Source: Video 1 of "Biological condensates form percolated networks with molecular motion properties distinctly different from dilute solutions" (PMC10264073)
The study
The authors rebuild condensates from purified proteins, without cells, and develop a method to track individual molecules in the protein-dense (condensed) phase and the surrounding dilute phase at the same time.

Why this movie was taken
It shows the raw tracking data for a postsynaptic density mixture (PSD-95, Shank3, GKAP, Homer and a tetrameric NR2B tail) on a flat supported lipid bilayer. NR2B is tethered to the bilayer; about 1% is labelled with the photo-switchable dye Alexa 647, so single molecules appear as grey-white spots that switch on and off. Imaging is TIRF-based dSTORM, with 30 ms exposures. Blue lines mark phase boundaries calculated from localisation density, with condensed phase inside. Tracks are overlaid by software (caption: step length >5): red for the condensed phase, green for the dilute phase, yellow for tracks assigned to both sides of a boundary. The caption does not explain the small crosses. Single panel, played in real time; the printed clock runs from 0 s to 3 s. Scale bar 500 nm.

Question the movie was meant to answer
How do individual NR2B molecules move in and around the condensed phase?

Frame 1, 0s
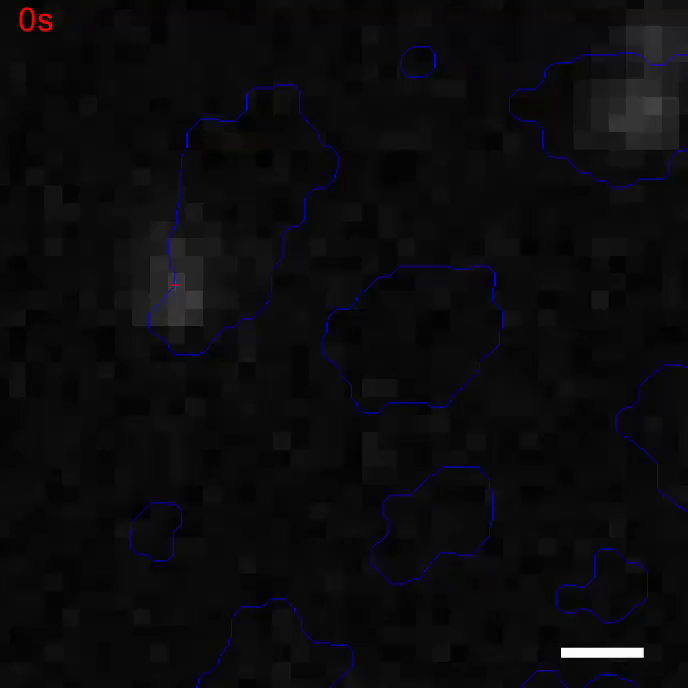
NR2B tails here sit in a two-dimensional version of the postsynaptic density, the protein layer beneath excitatory synapses. Each tetrameric tail, standing in for the cytoplasmic end of an NMDA receptor, is tethered to a fluid bilayer and can bind several PSD-95 molecules. In other work, PSD-95 connects through GKAP to Shank3, and Shank3 to Homer; because each partner has several binding sites, the mixture condenses into a network, which concentrates NR2B in patches while sparser NR2B remains on the surrounding membrane. The experiment asks whether the network slows, traps or releases individual tails, and how they exchange across its edge.

The system is already phase-separated: condensed patches range from about 0.2 µm to over 1.5 µm long, with irregular outlines, although these are computed from accumulated localisations and need not be exact physical edges. The patches look dark because about 1% of NR2B is labelled and most dyes are off, not because they are empty. Two emitters stand out: one at the side of the elongated patch, marked as condensed-phase although it lies on the boundary, and one inside a large neighbouring patch, with weaker signal at that patch's edge. None is evident in the dilute phase. A single frame cannot yet show mobility.

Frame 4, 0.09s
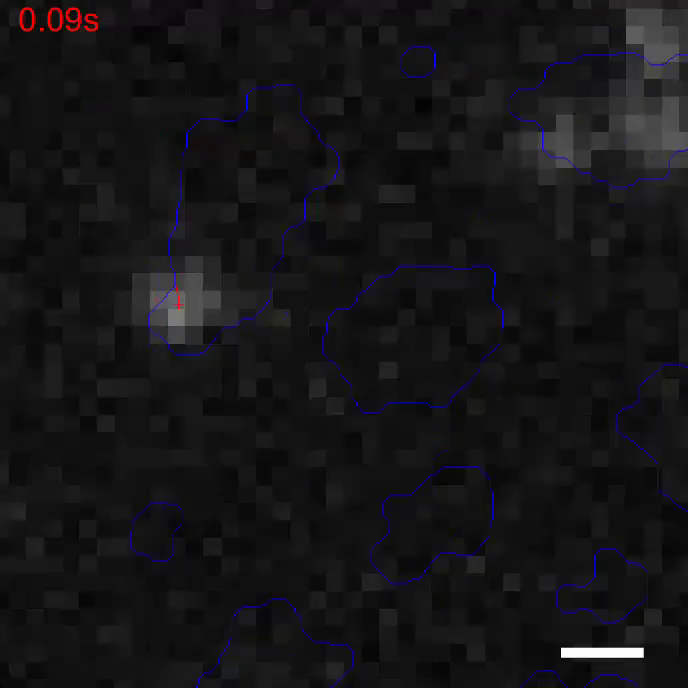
The NR2B molecule at the edge of the elongated patch stays with the condensate, and after one early step it hardly moves. Its first step, roughly 100 nm in 30 ms, carries it from the boundary to just inside. Over the next two steps it shifts only about 10 nm each, probably within localisation error. Its first position came from a dim spot, so part of that opening step may be imprecision too. The later positions fit its condensed-phase label.

Such a pause is what transient trapping would look like: a tetrameric tail holding several PSD-95 molecules must release most of its bonds before it can diffuse again. That is a guess from 90 ms of one molecule, and slow motion through a crowded network would look similar.

In the large neighbouring patch, signal fades, returns and appears at a new place along the edge by 0.09 s. No track links these spots, so dyes switching on and off explain them as well as movement does.

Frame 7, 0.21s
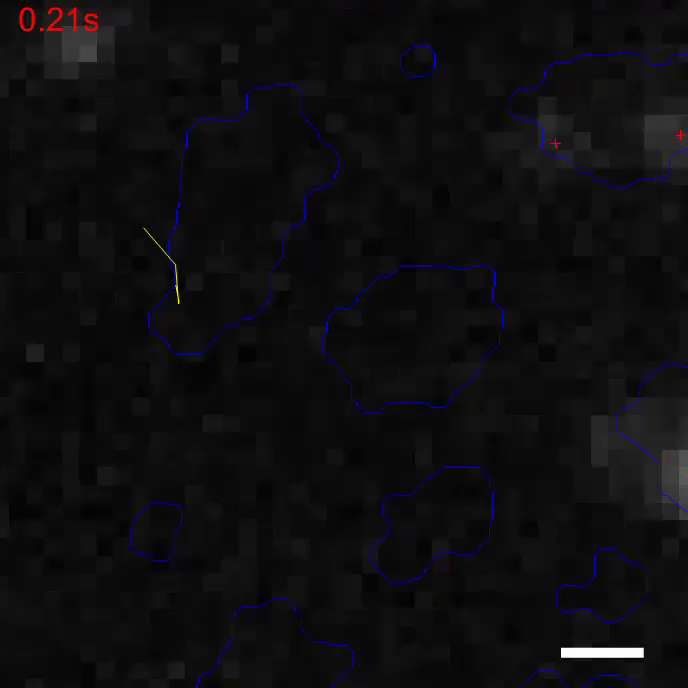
An NR2B tail beside the elongated patch is scored as leaving, but the light points to separate tails blinking rather than one escaping. After its pause, the track jumps about 240 nm along the boundary at 0.12 s, then about 300 nm further, ending some 150 nm outside; it is now assigned to both phases. Yet at 0.12 s the original site inside the tip is still lit while another emitter already shines outside, almost exactly where the track later ends, and the track position falls between them. Light deeper in the tip suggests a third tail. By 0.18 s all are dark, probably switched off or bleached.

The first tail may therefore still be held by its PSD-95 bonds, and the outside emitter is either another NR2B molecule on the bilayer or one bound at the patch's rim. Release followed by fast diffusion is not excluded, but the movie does not need it here.

In the large neighbouring patch, two NR2B molecules marked as condensed shift only tens of nanometres between 0.18 and 0.21 s. A tail in the condensed patch at the side lights up at 0.21 s, and an untracked emitter appears in the dilute phase.

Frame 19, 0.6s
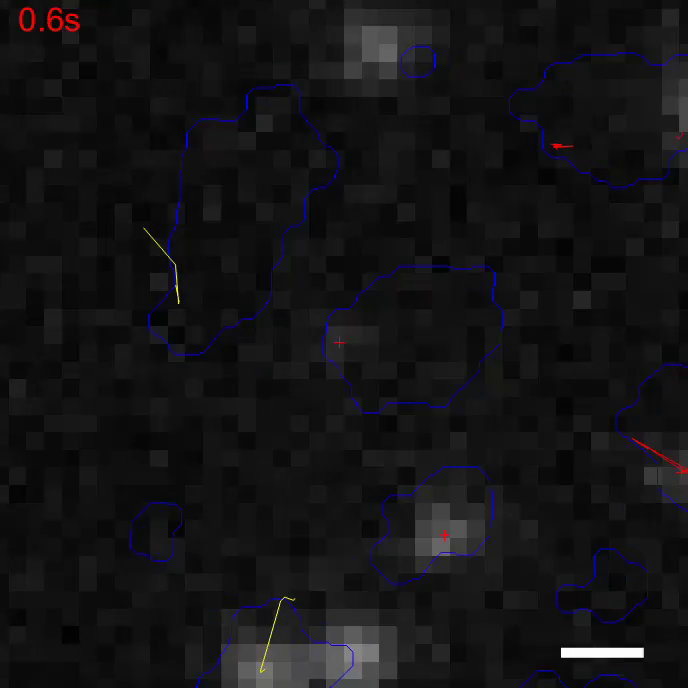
An NR2B tail is now scored as entering a condensate, though one step carries the whole claim. The molecule, labelled dilute just outside the lower patch, shifts only about 60 nm between 0.27 and 0.33 s and is relabelled condensed on the outline at 0.36 s. By 0.39 s its track lies about 450 nm away inside the patch. The outer site is then dark and the inner one persists, dimly at times, to 0.6 s, as expected if PSD-95 recaptured the tail. Covering that distance in 30 ms would need about 1.6 µm²/s, however, and a different dye switching on inside would look the same. Another tail, at the patch's far edge, stays within about 60 nm from 0.51 s.

In the condensed patch at the side, a track goes about 350 nm out and back to nearly the same place. Both ends glow together from 0.21 s, so two blinking, nearly stationary tails are more likely than one shuttling molecule. The tail at the upper patch's edge stays within about 100 nm until it goes dark by 0.42 s, consistent with confinement.

Dilute does not always mean mobile: an untracked emitter, roughly 100 nm outside the smallest patch's outline, stays within about 40 nm from 0.3 to 0.6 s, perhaps held by a tiny cluster, the patch's unresolved rim or a bilayer defect.

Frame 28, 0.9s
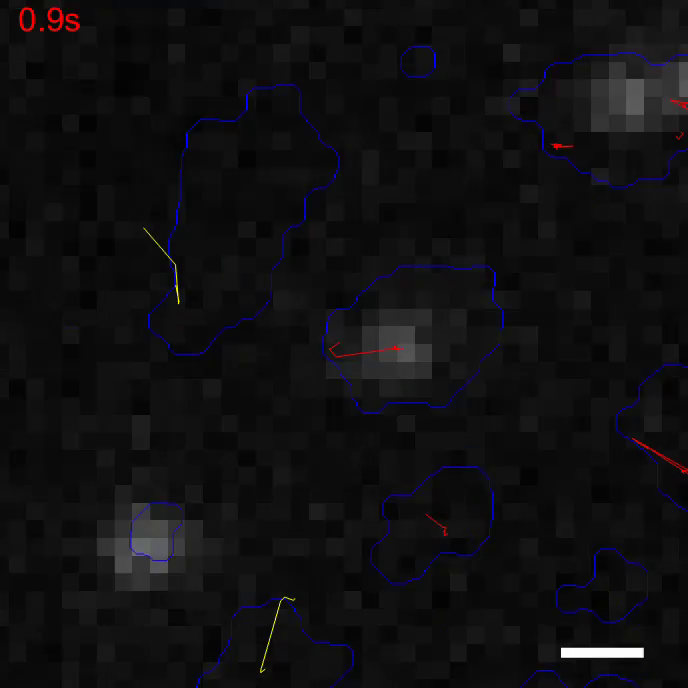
Within the condensates, NR2B tails are mostly held, and two apparent relocations probably come from neighbouring tails blinking. In the central patch, a molecule lingers at the edge from 0.6 to 0.69 s, with steps of about 10-75 nm. Its track then jumps roughly 360 nm inward by 0.72 s and stays there to 0.9 s. One tail could have released its PSD-95 bonds, crossed a looser part of the network and been caught again. However, the edge signal is bright at 0.66 s, dims and spreads at 0.69 s, and the inner spot stays weaker, so one dye fading as another switches on is at least as plausible.

The tail in the patch below is confined within tens of nanometres through 0.72 s. Its final 140 nm step at 0.75 s comes from light spread over two sites some 250 nm apart, with the old one apparently still lit, so a neighbour probably pulled the position. All is dark there by 0.78 s.

The untracked dilute emitter remains in place until 0.72 s, now about 0.4 s in all, which strengthens the case for local immobilisation outside patches. The tail at the lower patch's far edge also lasts until 0.72 s, and a new emitter lights over a tiny patch by 0.87 s.

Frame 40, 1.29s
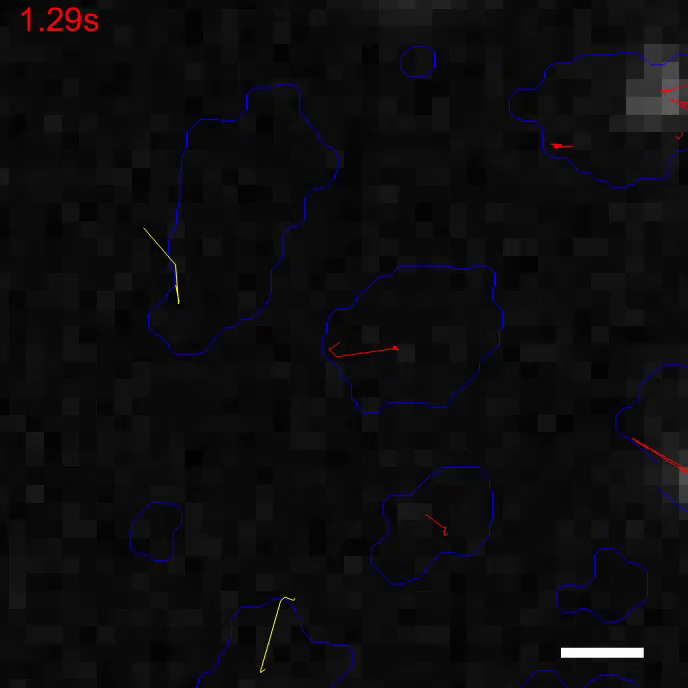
NR2B tails keep appearing at the same places inside condensates, which fits local holding that outlasts a single dye-on period. In the lower patch an emitter lights at 1.11 s within about 100 nm of where the entering track ended, brightens at 1.17 s and is dark by 1.23 s. In the side patch, signal returns by 1.29 s at the inner end of the out-and-back track, supporting two blinking, slow tails over one shuttling molecule. The same PSD-95-bound tail may have switched on again, but another tail caught at a dense site would look alike.

The inner tail of the central patch holds position until 0.96 s and is dark by 0.99 s. An unlinked spot at 1.08 s, brighter at 1.11 s, lies about 150-200 nm away and barely moves between frames, so slow drift while dark and a second held tail are both possible. In the upper patch, a newly tracked tail stays nearly still from 1.17 to 1.29 s.

The emitter over a tiny patch shifts less than about 40 nm over 90 ms and goes dark by 0.99 s without visibly leaving. No new boundary crossing is tracked.

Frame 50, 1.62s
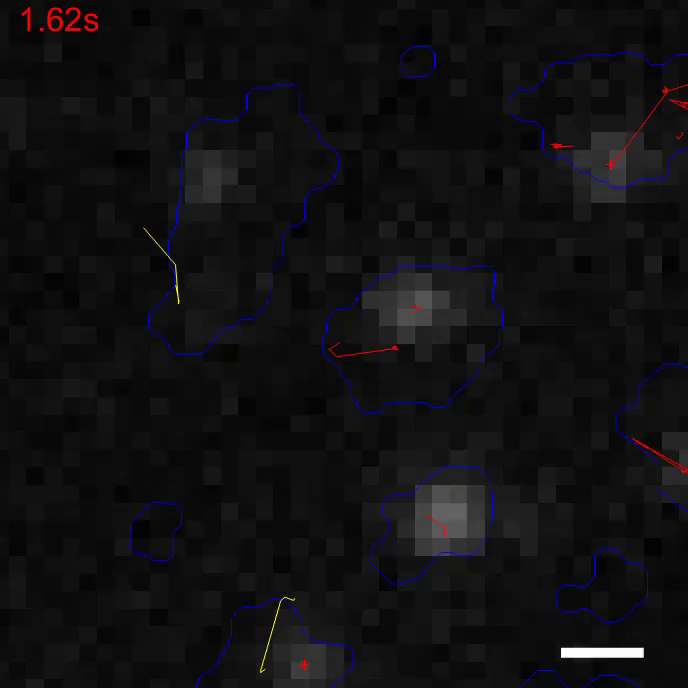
Condensed NR2B mostly stays put again, even as a track in the upper patch seems to break free. Its tail is nearly still through 1.5 s, then the track moves about 400 nm by 1.53 s and another 160 nm by 1.56 s, where it remains. A tail shedding its PSD-95 bonds and being recaptured near the edge could give such a track. However, both sites, nearly 600 nm apart, are lit together at 1.5 s, and at 1.53 s the far one is already the brighter while the track position falls between them. These are therefore two held tails, one fading as the other switches on, and not a release.

New tails in the central and bottom patches barely move to 1.62 s, and the patch between them relights near its earlier holding site.

At 1.35-1.38 s an emitter also relights within about 100 nm of where the apparent exit from the elongated patch began, as expected if the original tail never left. A dilute emitter visible only at 1.56 s could have diffused off or switched off.

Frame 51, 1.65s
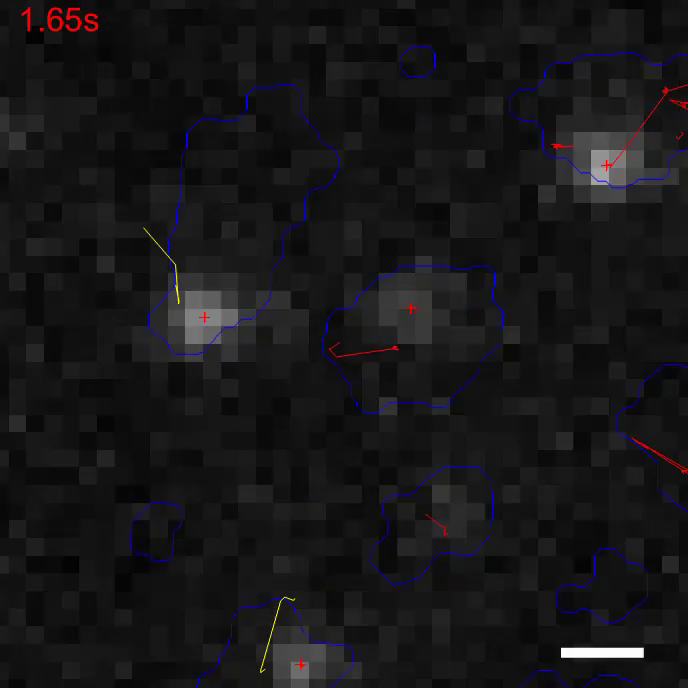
Three NR2B tails stay held in their condensates over this 30 ms. Those in the upper, central and bottom patches each shift only about 25 nm, seemingly in the same direction, so shared sample jitter is likelier than independent diffusion. The upper tail brightens without relocating, which means its intensity is changing while the molecule stays put.

In the elongated patch, one emitter goes dark as another lights in the opposite tip, about 850 nm away. A single tail would have to diffuse at roughly 6 µm²/s to cover that, implausibly fast inside a PSD-95 network, so these are almost certainly two molecules blinking, and no track joins them. The new tail lies nearly 200 nm from where the apparent exit began, so it need not be the original one.

Emitters in the side patch and the patch below the central one fade nearly to background where they were, consistent with dyes switching off. No exchange across a boundary is seen.

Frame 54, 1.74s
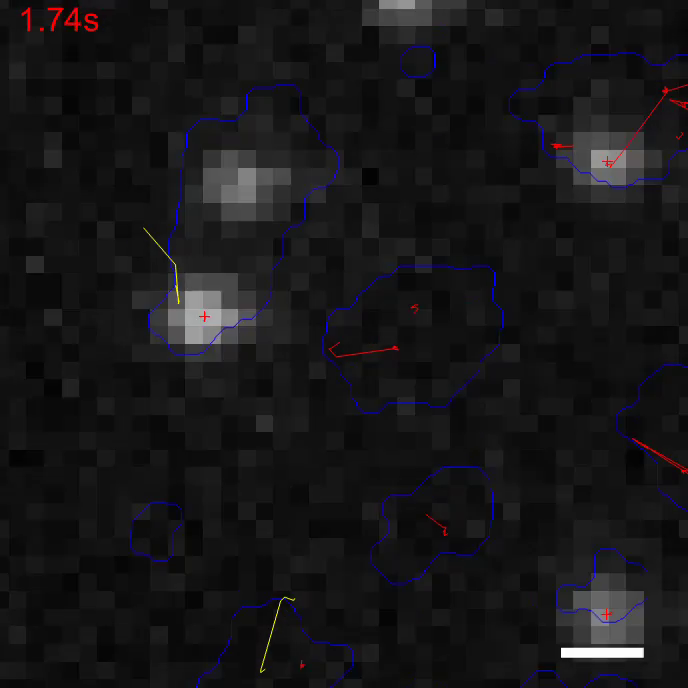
NR2B tails in four condensates remain held wherever they can be followed. In the elongated patch's tip, the tail stays within about 30 nm for 90 ms, and the upper-patch tail shifts only about 25 nm. These small shifts no longer share a direction, so localisation error probably dominates here, rather than sample jitter.

The elongated patch now gives direct evidence for multiple tails: a second emitter lights about 840 nm from the tip while the tip tail is still on, so they cannot be the same molecule. That supports the earlier two-molecule reading of this patch.

A newly lit tail in the small lobed patch moves only 20-40 nm from 1.68 to 1.74 s, just inside the boundary. Even a small patch therefore seems able to hold NR2B, probably through several PSD-95 bonds. The bottom and central tails go dark by 1.71 and 1.74 s without visibly moving away, as expected for dyes switching off. No boundary crossing is tracked.

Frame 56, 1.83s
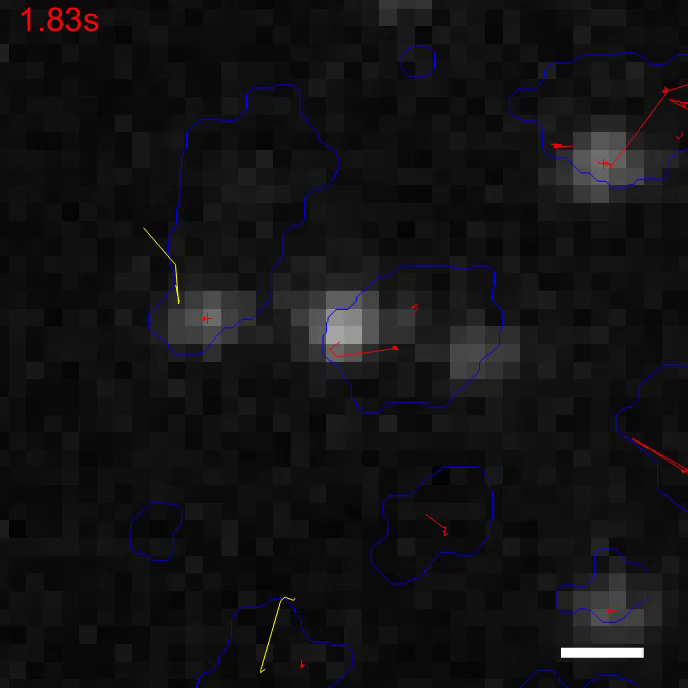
NR2B tails in three condensates are still held, now for up to about 180 ms for the one in the elongated patch's tip. That tail and those in the upper and small lobed patches shift only about 15-30 nm in 90 ms. A tail diffusing freely on a bilayer at about 1 µm²/s would typically cover some 600 nm, so binding to the PSD-95 network probably restrains them. Tip and lobed-patch tails dim in place, consistent with photophysics rather than escape.

The elongated patch's second tail flares at 1.77 s without moving and is dark by 1.83 s, probably switched off.

In the central patch, two tails light by 1.83 s at opposite edges, about 800 nm apart, so they are separate molecules. One lies roughly 100-200 nm from where the earlier inward jump began. It could be the original tail still held near the edge, which weakens that jump, or a neighbour. Neither is tracked yet, and no boundary crossing is tracked.

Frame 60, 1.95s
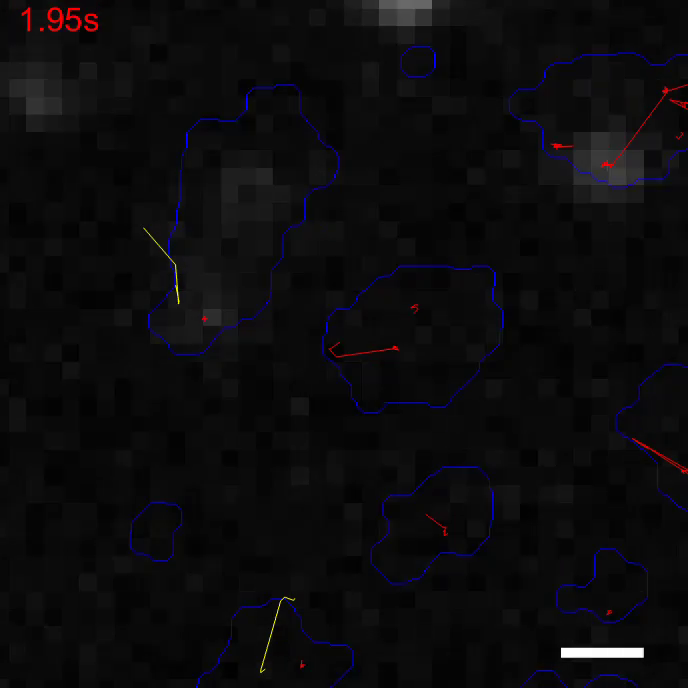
NR2B tails remain held at the same sites through gaps when their dyes are dark. In the elongated patch, the tip tail is dark at 1.86 s and returns within tens of nanometres at 1.89-1.92 s. The second tail's site, about 850 nm away, relights at 1.86 s, supporting the earlier reading that its dye had only switched off. Both are lit at 1.89 s, again showing two molecules. Probably each tail keeps several PSD-95 bonds while its dye blinks, though a neighbour at the same dense site could look alike.

The upper-patch tail has now stayed for about 0.4 s since 1.56 s, fluctuating in brightness without relocating. The two central-patch emitters and the lobed-patch tail go dark by 1.89-1.92 s without visibly moving away, so loss of signal need not mean escape.

Outside any outlined patch, an untracked emitter stays near one place from 1.92 to 1.95 s, too briefly to distinguish slow motion from pausing. No boundary crossing is tracked.

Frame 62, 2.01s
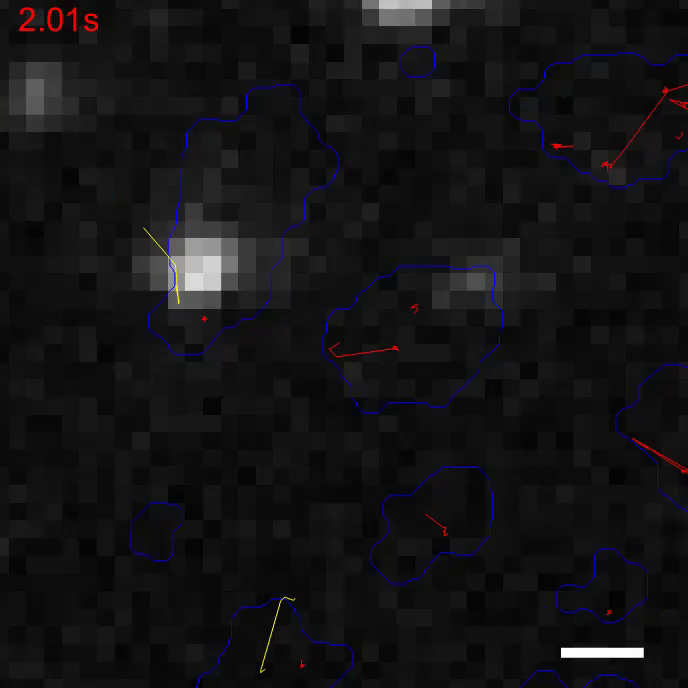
NR2B tails in the elongated patch light up at separate sites, again showing several molecules rather than one jumping. At 1.98 s one emitter brightens near the second tail's earlier site while another appears about 550 nm away, near the side where the apparent exit began. Because they overlap in time, the far one going dark as the near one flares at 2.01 s is not a crossing. The new tail sits inside the boundary, roughly 130 nm from the old exit track, and barely shifts in 30 ms, so it may be a neighbour held in the same network.

The upper-patch tail fades in place and is nearly dark by 2.01 s, ending about 0.4 s of holding, probably by switching off.

The untracked emitter outside any outline has now stayed within a few tens of nanometres since 1.89 s. Free diffusion at about 1 µm²/s would typically cover some 700 nm in that time, so local immobilisation now looks likelier than a pause, perhaps on a cluster too small to be outlined. A second bright emitter, lit since 1.71 s, is centred on or just past the edge of view, so its phase cannot be judged. No crossing is tracked.

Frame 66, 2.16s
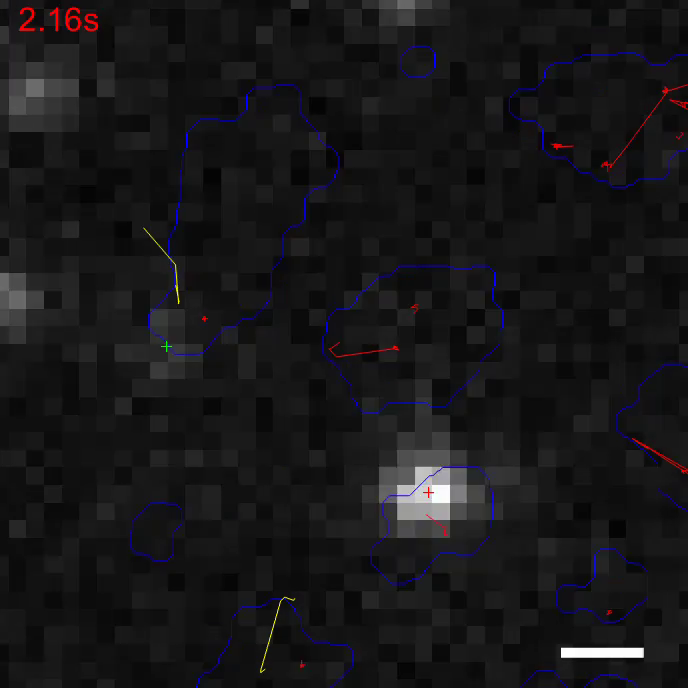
NR2B tails in the condensates are held until their dyes go dark, while new ones light elsewhere. In the elongated patch, the side tail dims at 2.04 s, brightens at 2.07 s and fades by 2.10 s, all within a few tens of nanometres. A tail near the central patch's edge stays within about 20 nm from 2.01 s, then is dark by 2.16 s. Neither is seen leaving.

A bright condensed-labelled tail lights just inside the patch below the central one, about 130 nm beyond where the earlier final step ended. The original tail could have crept there while dark, but a neighbour bound to PSD-95 is equally possible.

The dim emitter at the elongated patch's tip is labelled dilute yet lies on the boundary, so one weak localisation cannot show an escape. It is over 500 nm from the faded side tail, and no track joins them.

Outside the outlines, the immobile emitter has now persisted for about 0.27 s, which strengthens the case for local immobilisation there, probably by an unresolved cluster or bilayer defect. A new one stays put from 2.07 s, and the older bright one remains lit, but both lie at the edge of view, where an outline just beyond it cannot be excluded.

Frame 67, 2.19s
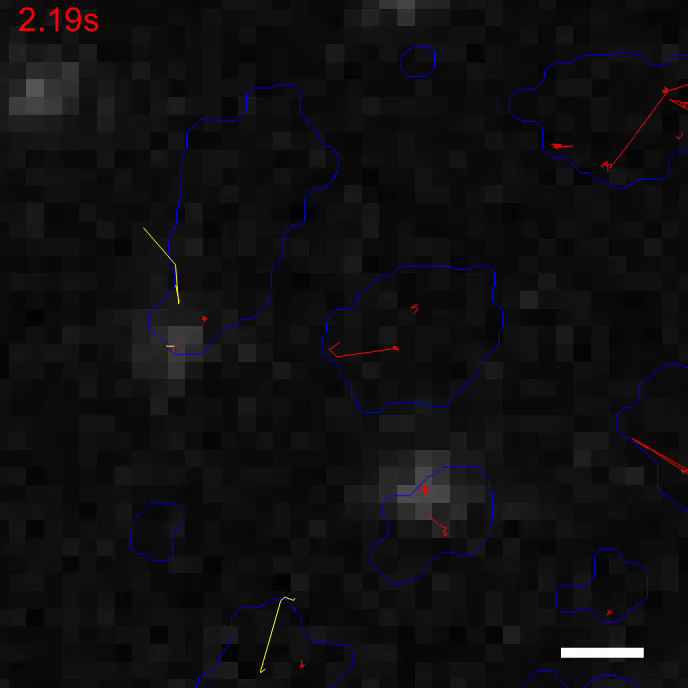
An NR2B tail at the elongated patch's tip is now scored as crossing from dilute to condensed, but this is weak evidence for real entry. Its track moves only about 50 nm in 30 ms across a computed outline, and the dim emitter's light spreads over both sides. A tail held loosely at the edge, or simple localisation error, would give the same label change, so the earlier dilute label may not have marked a free molecule.

In the patch below the central one, the bright tail loses most of its signal while shifting only about 25-35 nm. That fits a dye changing brightness on a network-held molecule, not release.

Outside the outlines, the long-lived emitter stays put, still consistent with local immobilisation. Of the two at the edge of view, one dims in place and the newer one goes dark between frames; it probably switched off, although it could have diffused out of view.

